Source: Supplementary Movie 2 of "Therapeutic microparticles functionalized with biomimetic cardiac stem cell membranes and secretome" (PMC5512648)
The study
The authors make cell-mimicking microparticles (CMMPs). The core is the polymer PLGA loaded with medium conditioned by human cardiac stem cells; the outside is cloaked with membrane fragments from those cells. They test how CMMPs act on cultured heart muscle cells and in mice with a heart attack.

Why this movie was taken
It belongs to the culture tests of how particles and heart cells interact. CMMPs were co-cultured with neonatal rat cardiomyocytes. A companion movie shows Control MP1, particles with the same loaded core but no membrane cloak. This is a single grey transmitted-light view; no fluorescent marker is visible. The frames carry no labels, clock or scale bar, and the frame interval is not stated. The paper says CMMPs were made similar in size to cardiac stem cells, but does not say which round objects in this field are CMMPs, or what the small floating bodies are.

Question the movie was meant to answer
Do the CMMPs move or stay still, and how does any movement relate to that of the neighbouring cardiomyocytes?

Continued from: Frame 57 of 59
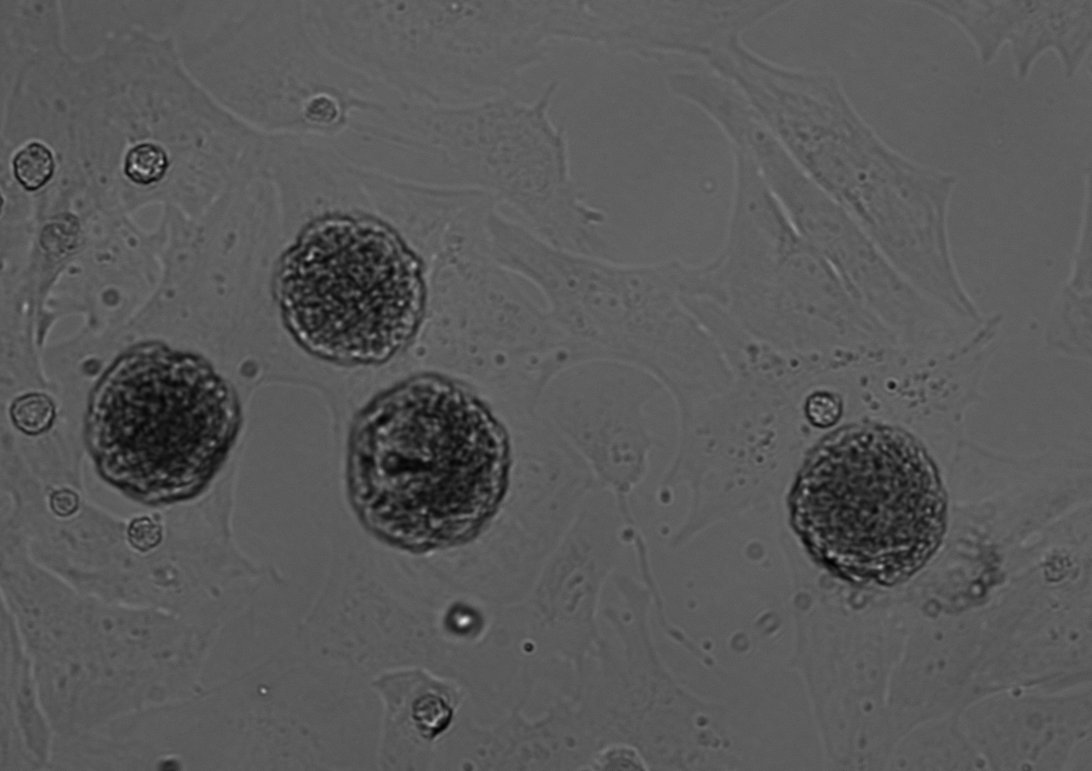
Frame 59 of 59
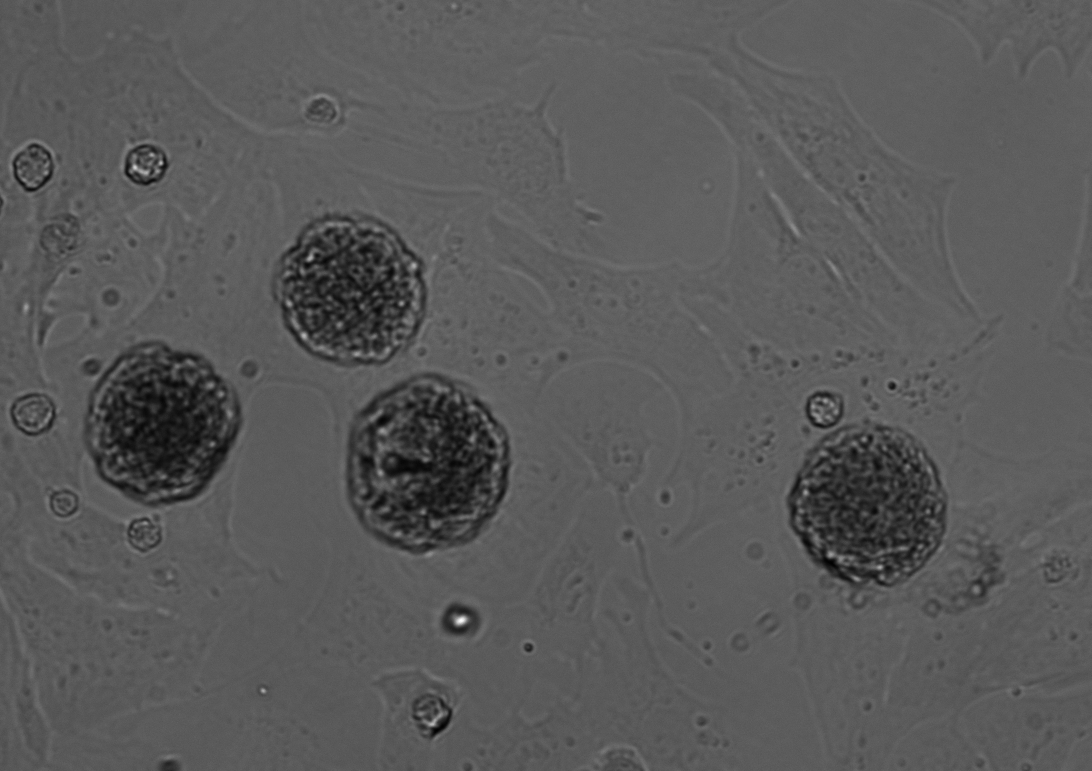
The cell layer rests to the end of the movie. The small round body beside the isolated sphere holds its place within flicker, and the large pointed cell's streaks keep their contrast, as expected two and three frames after a pull; at five-frame spacing the next contraction would fall at frame 61.

All four large spheres stay at their resting angles and positions, and none has travelled over the movie. Their quiet while the layer rests supports passive motion imposed by beating. If these are CMMPs, two of them turn by about a degree at nearly every beat, the left-hand one turns irregularly, and the isolated one turns by a fraction of a degree. That doesn't show whether the membrane cloak binds cells: weight or simple contact could explain it. In the companion movie of uncloaked MP1, cells also beat, but the two large particles show no turning of this size.

The blurred body shifts toward the left-hand sphere by under a tenth of its width, mostly at frame 59. Moving without a beat again fits loose suspension, so it says little about CMMP attachment.

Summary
Cultured neonatal cardiomyocytes beat spontaneously: calcium released with each action potential drives actin-myosin shortening, which pulls on anything resting on or bound to the layer. Here the sheet contracts at frames 1, 5, 9, 14, 19, 25, 30, 32, 37, 41, 46, 51 and 56, relaxing by the next frame each time. The small round body beside the isolated sphere reports the beat best, moving about a tenth of its width toward the neighbouring cells. Cells at the top, lower left and right of the field shift in the same frames, so they are probably electrically coupled. The gaps are four to six frames, apart from one of two frames before frame 32; without a frame interval they give no rate.

The large granular spheres, probably CMMPs, do not travel, but they move with the beat. In the group of three, the lower sphere turns by about 1.4 degrees and shifts by under 1% of its diameter, and the upper one turns the opposite way by about 0.9 degrees. The isolated sphere turns by only about a quarter of a degree. The left-hand one turns irregularly, sometimes between beats. The blurred body drifts by about two thirds of its own width and steadily gains a bright centre, as expected of something loose that changes depth in the medium.

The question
If the large spheres are CMMPs, the movie answers it: they stay in place yet rock in time with the neighbouring cardiomyocytes. The upper and lower spheres turn and return with the beat (frames 5–6, 19–20, 32–33, 41–42, 56–57), keeping their shape and resting in between, so the cells probably move them passively. The response is uneven, being strong in two spheres, irregular in one and barely measurable in the isolated one.

Identity is supported by companion movies titled for rolling and travelling CMMPs, which feature one large sphere of this kind. In the MP1 companion movie the cells also beat, about every four to five frames, but its two large uncloaked particles show no beat-linked turning above about 0.04 degrees. That agrees with a role for the membrane cloak without proving it: there are few particles, the beating in that field is patchier, and weight, contact or position on a beating cell could also differ.

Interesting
The upper and lower spheres of the trio turn against each other like meshed gears, and their facing sides move the same way by similar amounts. A visible gap separates them, so a strip of cell sheet between them may be dragging both. The counter-rotation is clear; the shared strip is a guess. Traction mapping under labelled CMMPs and MP1, with gentle flow to test adhesion, would decide.

The extra pull at frame 32 is followed by another five frames later, so an early beat may have reset the pacemaker. Confidence is low, because each twitch occupies one frame and sparse or uneven sampling could create false intervals. Fast calcium or voltage imaging would decide.

A thin process bordering the bare gap beside the trio shortens steadily through the movie, its tip withdrawing by about an eighth of a sphere's diameter, unlike the reversible twitches. It could be a fibroblast or cardiomyocyte edge retracting through actomyosin tension or loss of adhesion. The shortening is clear, not its cause. Longer imaging with actin and cell-type labels, with and without myosin inhibition, would test this.

